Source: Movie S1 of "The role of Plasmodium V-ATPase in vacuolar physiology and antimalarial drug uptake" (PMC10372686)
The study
The authors conditionally delete subunits of the V-ATPase, a proton pump with a cytosolic V1 sector and a membrane-embedded V0 sector, in Plasmodium falciparum growing inside human red blood cells. They examine the digestive vacuole, the acidic compartment where the parasite breaks down host hemoglobin and stores the resulting heme as hemozoin crystals.

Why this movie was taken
To follow the vacuole over time in one live parasite after deletion of V0 subunit c. Synchronized c cKO parasites received rapamycin from 18 h after invasion to excise the gene. They also express CRT-mNG, the chloroquine resistance transporter fused to mNeonGreen, which marks the digestive vacuole membrane. Left: DIC, single confocal section. Middle: CRT-mNG, average intensity projection (grey). Right: merge, CRT-mNG in green. The printed clock (hours:minutes from first recording) runs from 00:00 to 21:30 over 45 frames, so roughly 30 min apart if evenly spaced. Scale bar 5 µm. No untreated control is shown.

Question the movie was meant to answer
What happens to the digestive vacuole membrane and the vacuole's contents as a parasite without subunit c develops?

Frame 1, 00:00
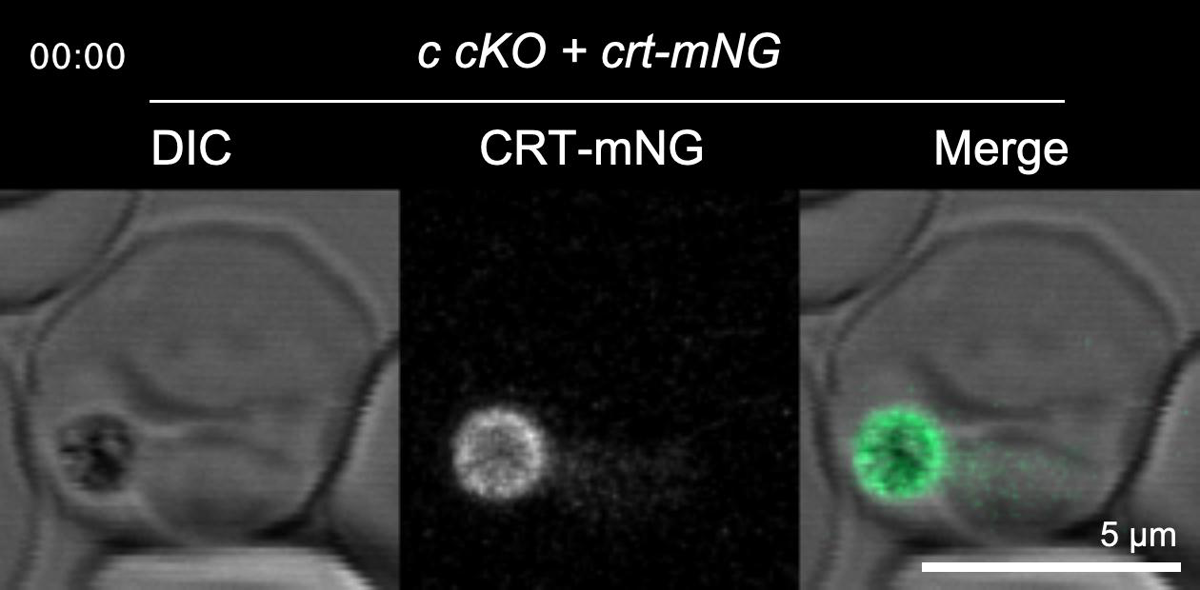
A *Plasmodium falciparum* parasite is growing inside a human red blood cell and digesting its host's hemoglobin in one large acidic vacuole. From other work, hemoglobin taken up from the host cytosol is delivered there, acid-active proteases cut it into peptides, and the released toxic heme crystallizes as hemozoin. The V-ATPase supplies much of the acidity: V1 hydrolyses ATP and turns the ring of c subunits in V0, which carries protons across the membrane. That gradient also drives transporters such as CRT, which exports peptides. Without subunit c, V0 should have no working rotor, so the movie asks whether the vacuole can keep its membrane and contents in order.

At this point the vacuole is still intact. CRT-mNG outlines a single round compartment, a little under 2 µm across, with no visible break; its interior also glows, at least partly because the projection adds membrane above and below. Dark hemozoin is confined within it, so this parasite has already digested a good deal of hemoglobin. The faint CRT-mNG in the adjoining parasite body may be transporter in transit through the secretory pathway, or weak background. The frame cannot report pH, nor how much subunit c made before excision remains.

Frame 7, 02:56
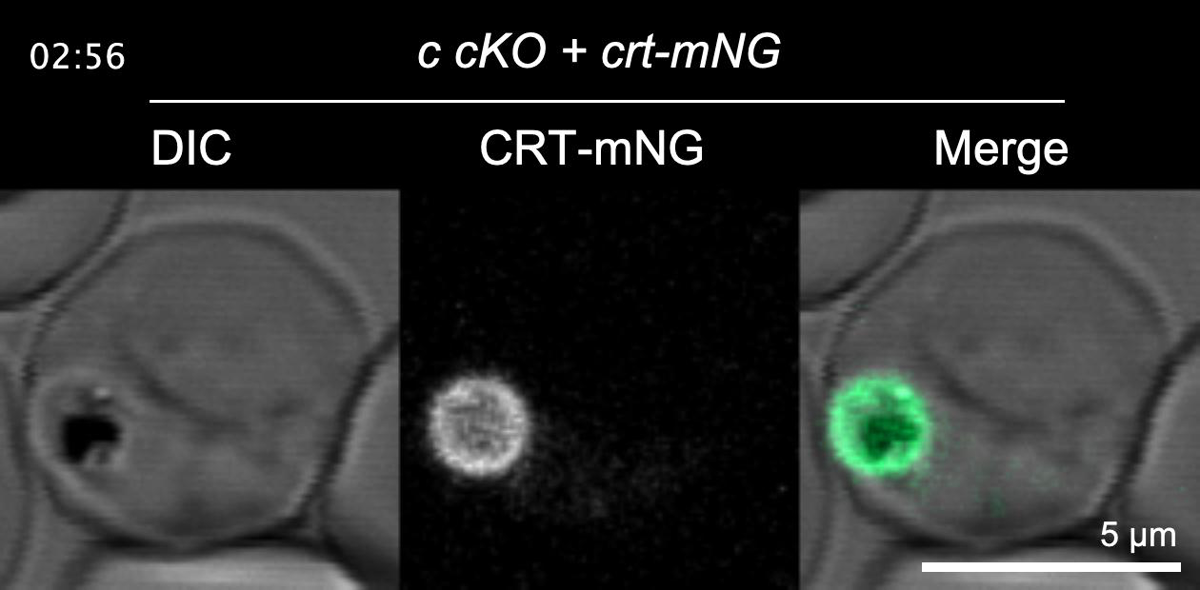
The vacuole is still a sealed, working-looking compartment three hours on, but its membrane is exchanging material or reshaping on the side facing the parasite body. CRT-mNG showed a small spur there at 00:29, a bright patch at 00:58 and another short point at 01:57, with only a blunt bulge left at 02:26 and a smooth circle again now. Such short-lived extensions could be vesicles fusing as they bring hemoglobin or new CRT, or tubules retrieving membrane. Half-hour sampling cannot separate these. In other work this vacuole can form membrane lobes that detach (PMC13645220), so without a control the spurs cannot be blamed on losing subunit c.

The vacuole is already enlarging: its outline has widened steadily from about 1.8 to 1.9 µm, roughly a quarter more volume, while the CRT-mNG on it has risen by about a third. New membrane is therefore probably still arriving. Hemozoin, spread through much of the lumen at first, now appears as a compact dark clump with clearer lumen beside it. The crystals may be gathering, but they normally tumble in live parasites, and a single DIC section could catch them differently each time. They remain inside the CRT-mNG boundary, so nothing suggests leakage.

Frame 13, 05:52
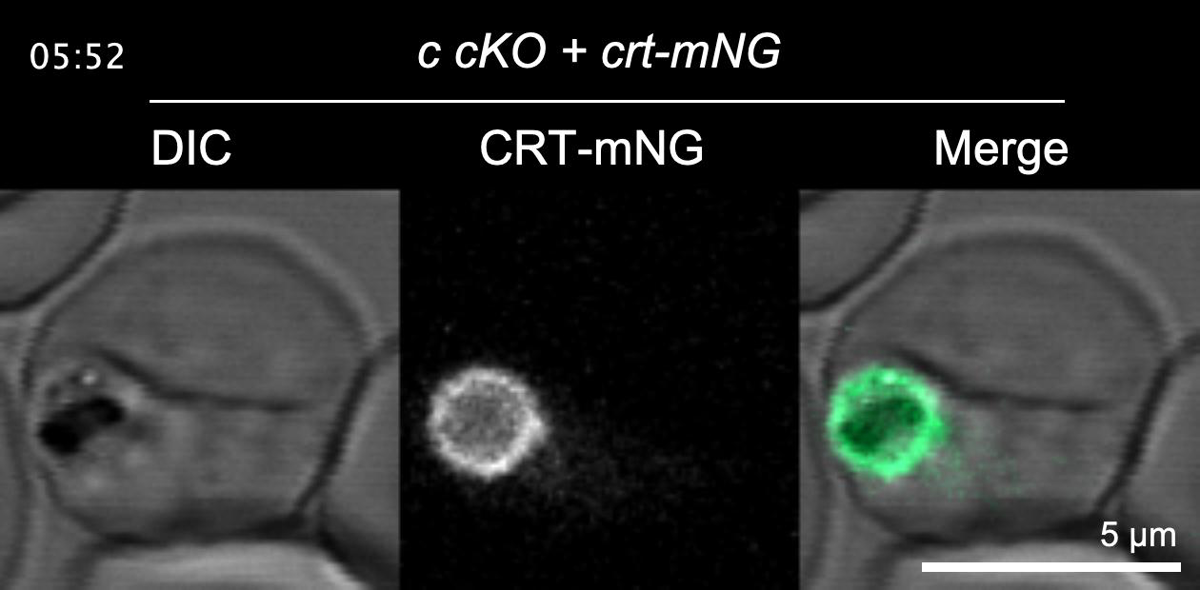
The vacuole is enlarging steadily while its membrane stays sealed, and the parasite around it is still growing. The CRT-mNG outline has widened from about 1.9 to 2.1 µm since 02:56, roughly 30% more volume, and about two-thirds more than at the start. Its CRT-mNG has risen by some 60% since the start against about 40% more surface, so, if display scaling is constant, new CRT-bearing membrane is being added rather than old membrane merely stretched. Continued delivery of hemoglobin and membrane could explain this. Osmotic swelling could add to it, if a weakened proton gradient leaves peptides and other solutes trapped, and no control is shown.

The parasite's border with the host cytosol has straightened and now reaches farther across the red cell, so the parasite probably still takes up nutrients and expands, although a shift in the DIC plane could contribute.

Hemozoin changed from a clump to a two-lobed mass by 03:54 and is elongated now; the scattered grains at 04:53 are weaker evidence, because that DIC section lies at a different depth. The repeated changes argue against the lasting crystal gathering I raised earlier and favour loose crystals tumbling in a fluid lumen. A short CRT-mNG point has reappeared toward the parasite body, so local membrane remodelling or traffic probably continues there.

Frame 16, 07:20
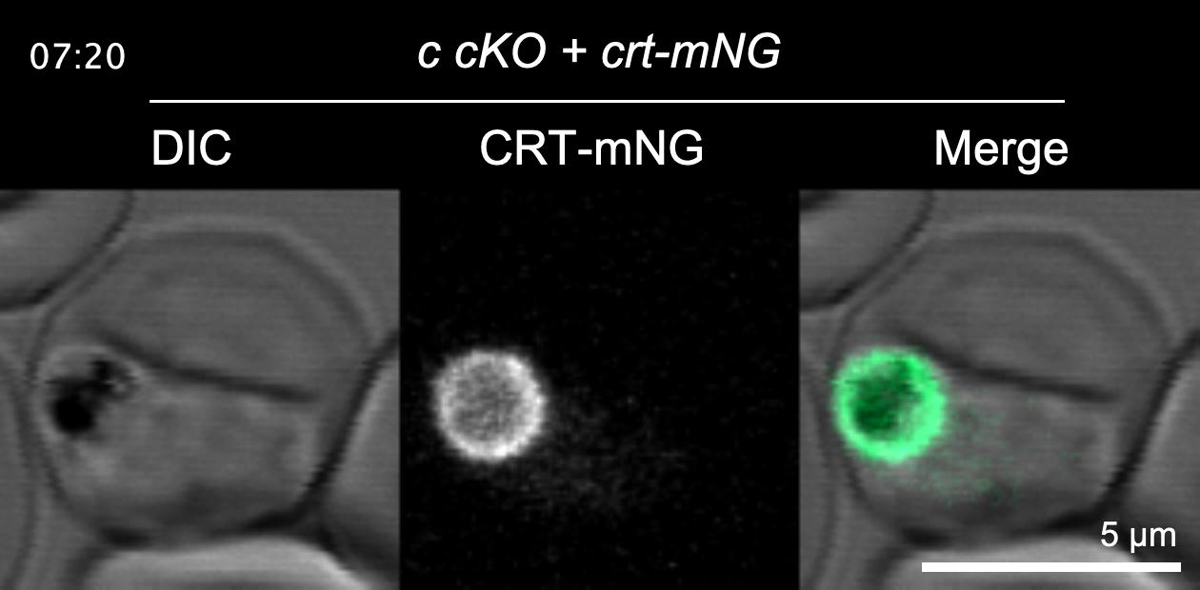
The vacuole is still remodelling its membrane locally while staying sealed. At 06:21 CRT-mNG marked a spur about 0.5 µm long with a bright base, the most prominent so far, reaching into the parasite cytoplasm. By 06:50 the outline was round again, and it remains so. CRT in the spur suggests it is continuous with, or docked on, the vacuole membrane. It could be a vesicle fusing or a tubule that retracted or pinched off; half-hour sampling hides which. The quick return to a sphere suggests a fluid membrane kept taut by internal pressure, not one that has torn.

The vacuole is barely wider than at 05:52, now nearly 2.2 µm, so its enlargement has slowed, although its CRT-mNG signal is still rising. That fits membrane delivery continuing at a lower rate and does not by itself separate delivery from osmotic swelling. Hemozoin keeps changing arrangement inside the CRT-mNG boundary, consistent with mobile crystals and no leakage. Whatever subunit c loss has done to acidity, it has not visibly disrupted this vacuole yet.

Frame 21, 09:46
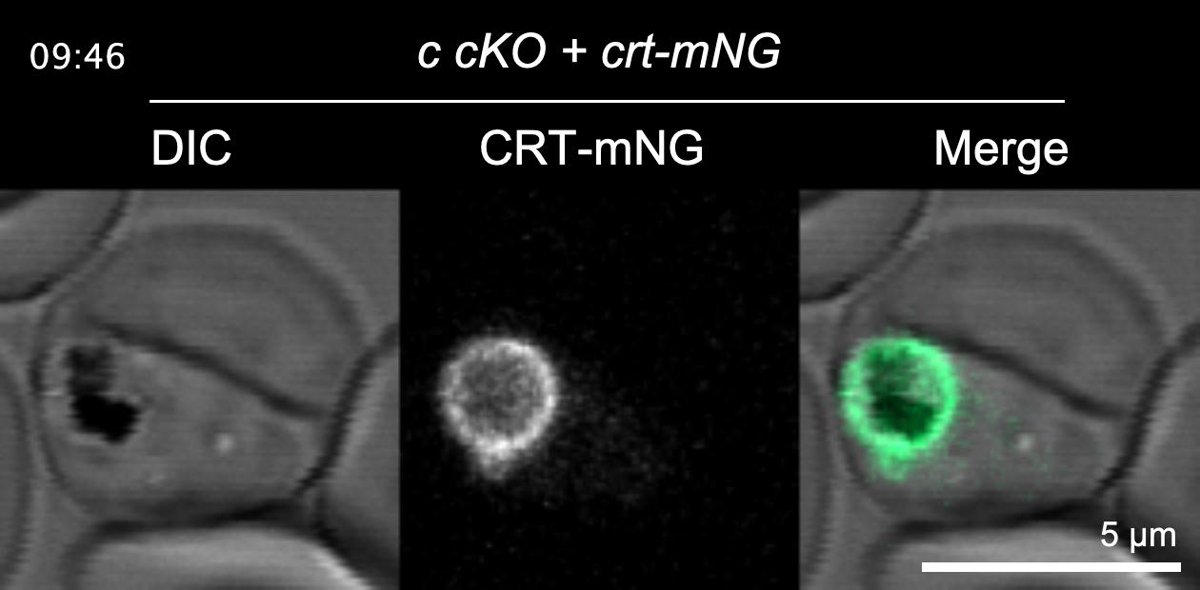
The vacuole is still sealed, but its membrane extensions toward the parasite cytoplasm now seem to last longer. CRT-mNG marked a bright patch at the vacuole's edge at 07:49, which shrank to a slight bump by 08:18. A new protrusion was visible by 08:48, reached roughly half a micrometre at 09:17 and remains now. Its base has shifted by about 40 degrees around the vacuole over that hour. Earlier spurs usually vanished between frames, so this could be one stalled fusion or retrieval event on a turning vacuole, or successive ones at neighbouring sites. Slowed membrane traffic after subunit c loss is a possible cause, but only a guess without a control.

The vacuole has widened again, from nearly 2.2 to almost 2.3 µm, so its volume is now about twice that at the start. The smooth, steady course favours growth by continued delivery, with osmotic swelling still possible. Hemozoin keeps rearranging inside the main lumen and does not visibly enter the protrusion, which may be too narrow or lack an open lumen. The parasite's border with the host cytosol has tilted without clearly advancing, so it gives no new evidence of parasite growth.

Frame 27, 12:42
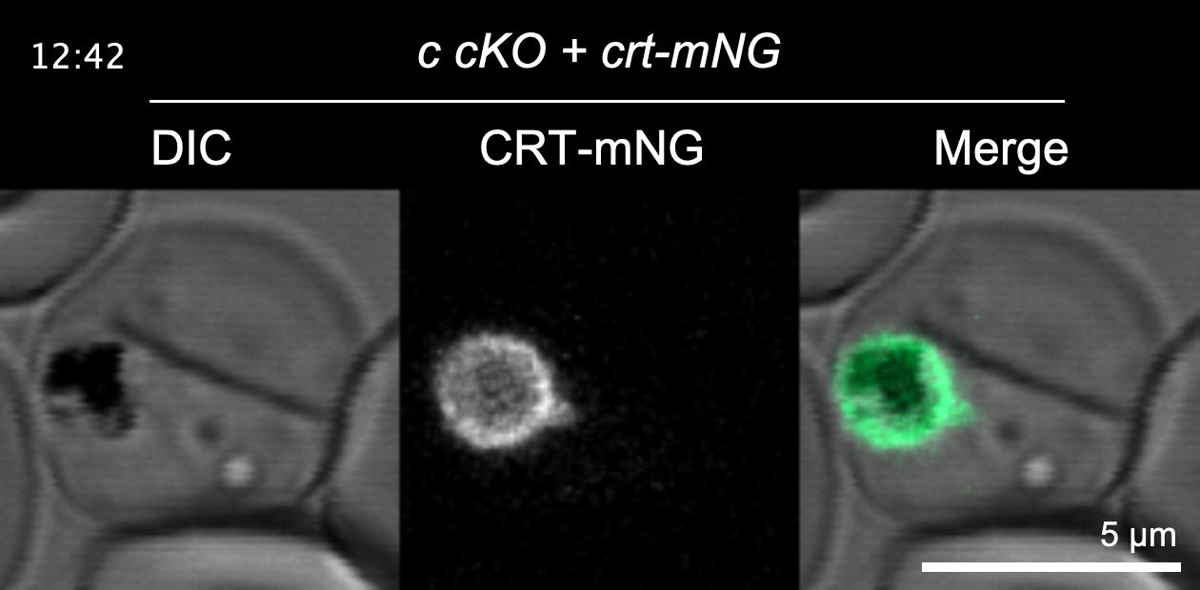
The vacuole now sends out membrane extensions frequently, but none lasts. The protrusion present at 09:46 was gone by 10:16, which weakens my idea of a stalled event. After two round frames, CRT-mNG gathered into a bright cone facing the parasite body at 11:14. At 11:44 a thin stalk with a knobbed tip reached about 0.7 µm, the longest yet. A broad point followed elsewhere on the edge at 12:13, and a spur faces the body again now. The stalked shape fits a tubule pulled out or budding, or a docked vesicle. The changing sites suggest repeated remodelling, unless the vacuole is rotating. Because V0 is embedded in this membrane, its loss might affect shape directly, but that is a guess.

The main body remains sealed and has stopped enlarging, still about 2.2 µm wide, with hemozoin inside. A dark round body has appeared in the parasite cytoplasm without visible CRT-mNG; it could be a hemoglobin-filled vesicle, but DIC cannot identify it. The faint CRT-mNG in the cytoplasm has fallen to less than half its 09:46 level while the vacuole's own signal has held steady. Bleaching is therefore unlikely, and less new CRT in transit is the better explanation, in step with the halt in enlargement.

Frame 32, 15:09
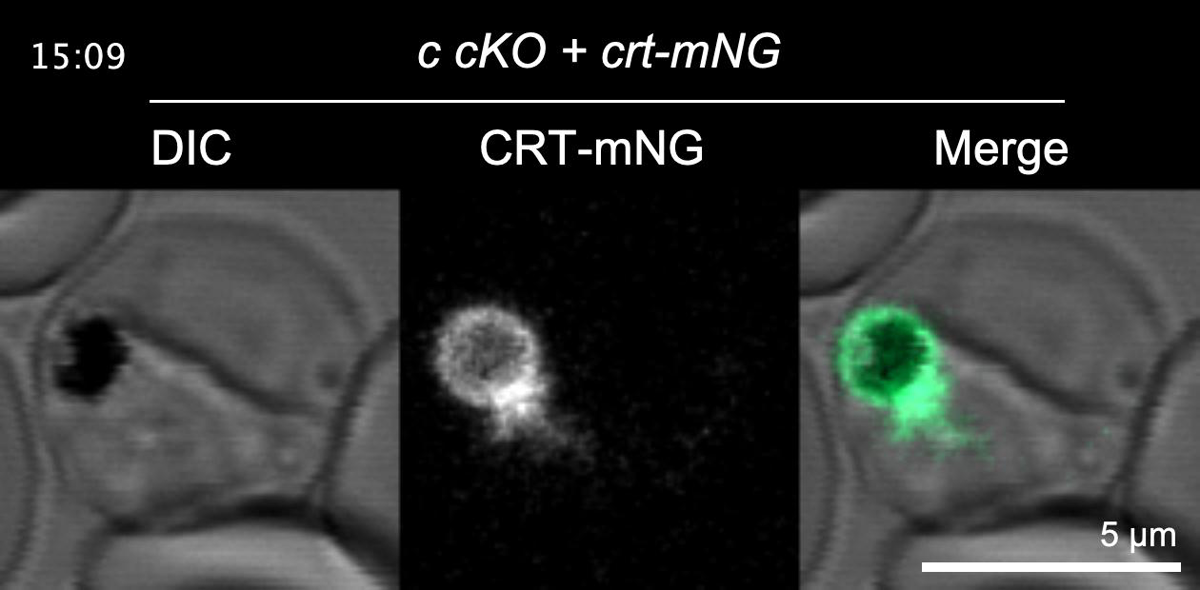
The vacuole has lost its taut shape for the first time, and its membrane is now reorganizing on a much larger scale. CRT-mNG gathered at the side of the earlier spur by 13:12 and thickened into a bright crescent there by 13:41, as the vacuole began to narrow. At 14:10 the whole outline turned angular, which suggests that internal pressure dropped, or that crystals pressed against a slack membrane. By 14:40 the main body was round again but smaller, now about 2.0 µm against 2.2 µm before, with a bright CRT-rich mass attached. That mass persists and trails into the cytoplasm.

Shrinkage to this width would free roughly a fifth of the sphere's surface, so the mass is probably surplus vacuole membrane, folded, tubulated or fragmenting, though stalled incoming vesicles could add to it. In other work, loss of V0 subunits triggers fission of this vacuole and loss of V1 does not (PMC13645220), so subunit c loss is a plausible cause; general decline or phototoxicity cannot be excluded here.

Hemozoin has packed into a compact mass inside the round part. A small dark body with very faint CRT-mNG now stands just beyond the parasite's border with the host cytosol, so the escape of a little material is possible though unproven. The parasite cytoplasm also looks more uneven in DIC.

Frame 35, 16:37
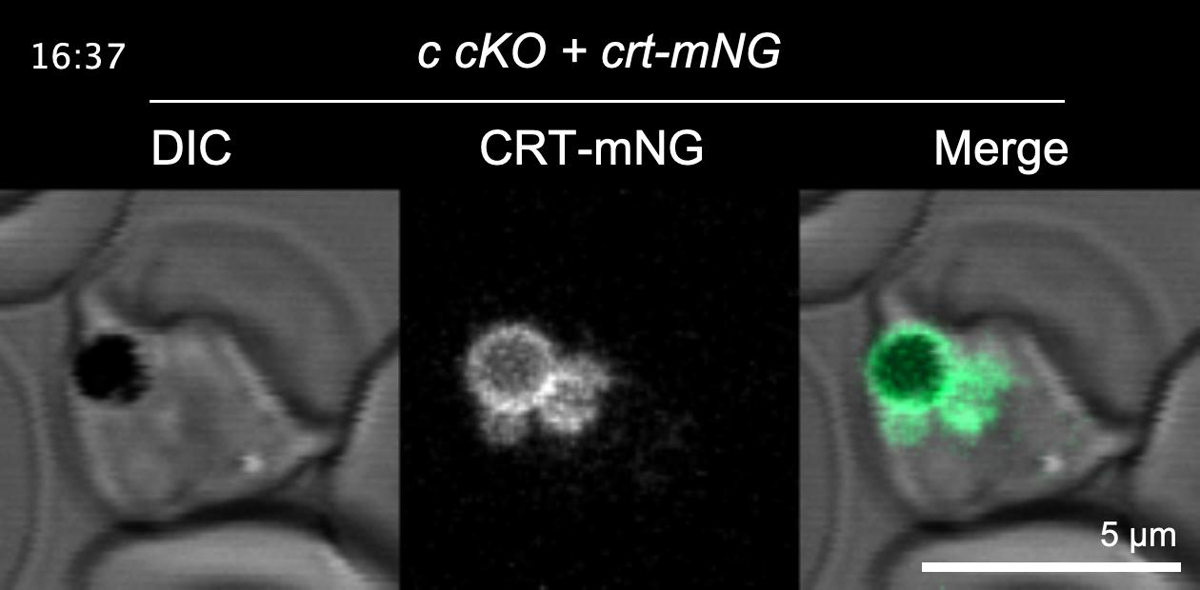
The vacuole is now breaking up into a shrinking, hemozoin-packed sphere and a growing cluster of smaller CRT-bearing compartments. At 15:38 its outline was teardrop-shaped, with CRT-mNG spread as a broad skirt into the parasite cytoplasm. By 16:08 the main body was round again with a trailing lobe, and now two distinct lobes adjoin it, the larger about as bright as its rim. Each is probably a cluster of vesicles or tubules too small to resolve.

The main body has narrowed from about 2.0 to just over 1.8 µm since 15:09, roughly a fifth less volume and over 40% less than at 12:42, and hemozoin now fills most of it. The parasite's total CRT-mNG has barely changed meanwhile. This supports the lobes being surplus vacuole membrane, shed as fluid leaves, although incoming vesicles may still be stalling there. The hemozoin shows no sign of entering the lobes, perhaps because the crystals are packed too tightly.

The parasite has become angular and its border with the host cytosol is kinked, so the whole cell may be declining, or the red cell may be deforming around it.

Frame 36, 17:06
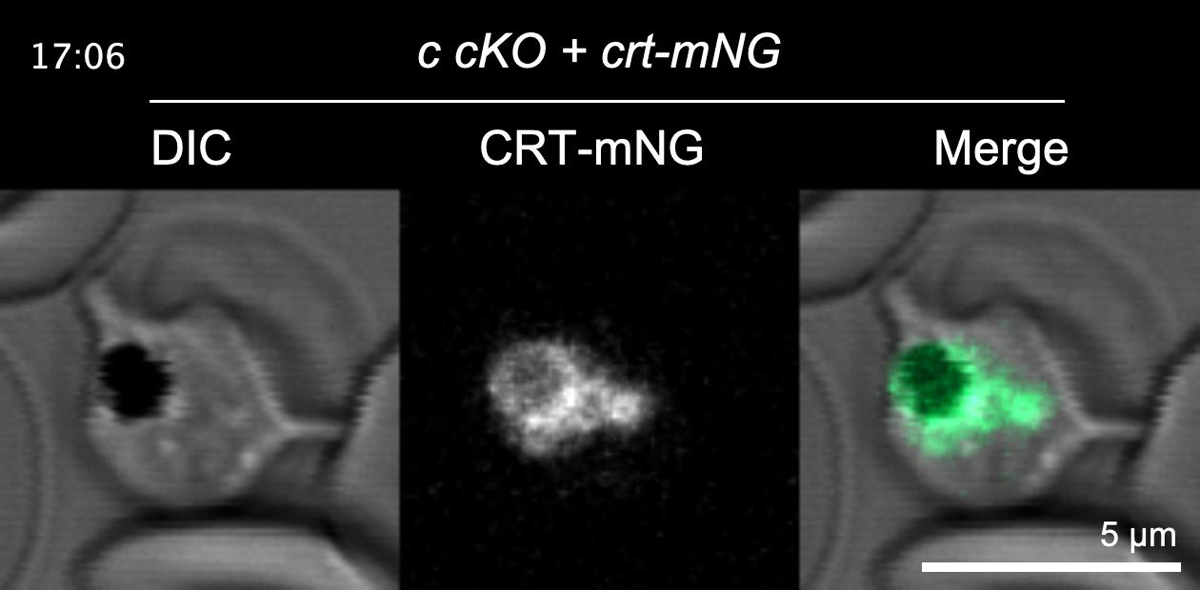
The vacuole's CRT-bearing membrane is still being redistributed into the fragments, while the sphere that holds the crystals keeps close to its size. The two separate lobes of 16:37 have given way to a continuous, irregular mass along the sphere's inner side, ending in a bright knot over 1 µm into the parasite cytoplasm. The lobes' rearrangement within half an hour suggests mobile vesicles or tubules, but whether the knot has detached cannot be resolved.

CRT-mNG along the sphere's rim has become fainter and less even than in the attached mass. This fits transfer of membrane into the cluster, although movement during the z-stack would also blur the rim. The sphere is about 1.7 µm wide, perhaps slightly narrower than before, and the hemozoin is still one compact mass within it, so the crystals are not visibly dispersing.

The parasite has become rounder and its cytoplasm more granular. A thin strand now runs from its tapered end to the host cell's edge, where that abuts a neighbouring red cell, and a pointed process extends beside the vacuole. Because the parasite lies inside its host, these are probably places where it stays attached as the infected cell contracts. Contraction would add to the case for whole-cell decline.

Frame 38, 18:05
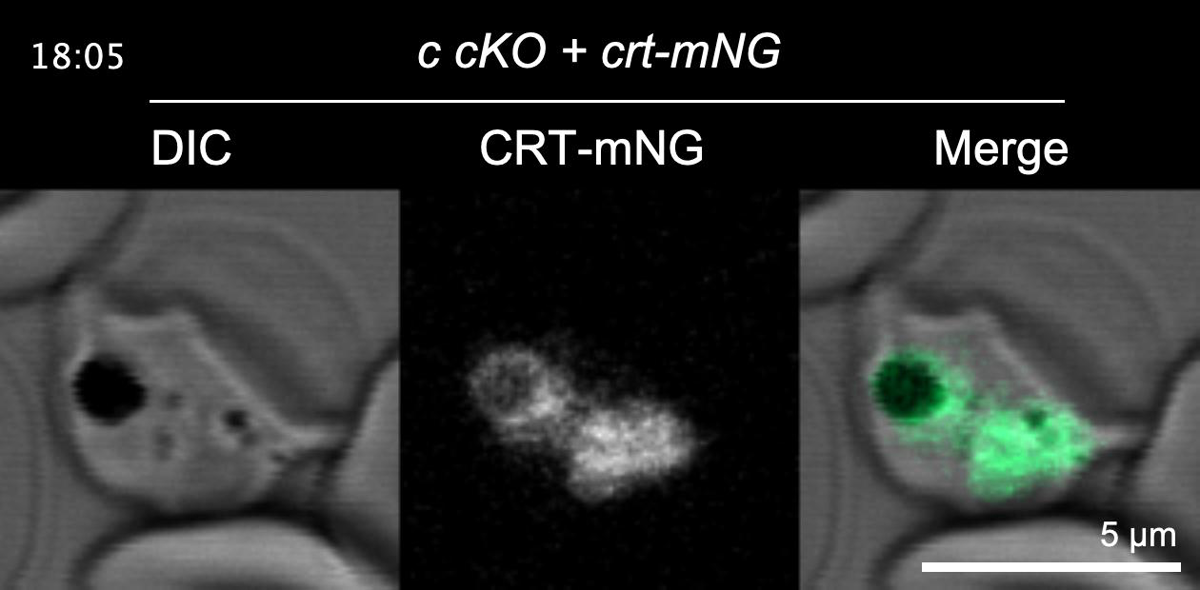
The vacuole's membrane is now largely separated from its crystals. At 17:36 CRT-mNG resolved into a ring-like compartment about 1 µm across, pressed against the sphere, with a bright patch and a dimmer lobe nearby. By 18:05 most of the CRT-mNG lies in a patchy mass over 2 µm long on the far side of the parasite, joined to the sphere only by faint signal. The ring suggests that at least some fragments enclose a lumen. Such rapid relocation favours a mobile vesicle or tubule cluster, though whether a membrane bridge remains is unclear.

The sphere, about 1.6 µm wide, keeps a dim CRT rim and its packed hemozoin. Several small dark bodies are now distinct in the cytoplasm, one overlapping the CRT-rich mass. They could be undigested hemoglobin vesicles whose delivery failed, or hemozoin shed with the fragments, so crystal dispersal is no longer excluded.

The parasite's rounding at 17:06 did not last; it is angular again, with the strand still present, which weakens simple contraction as evidence of decline.

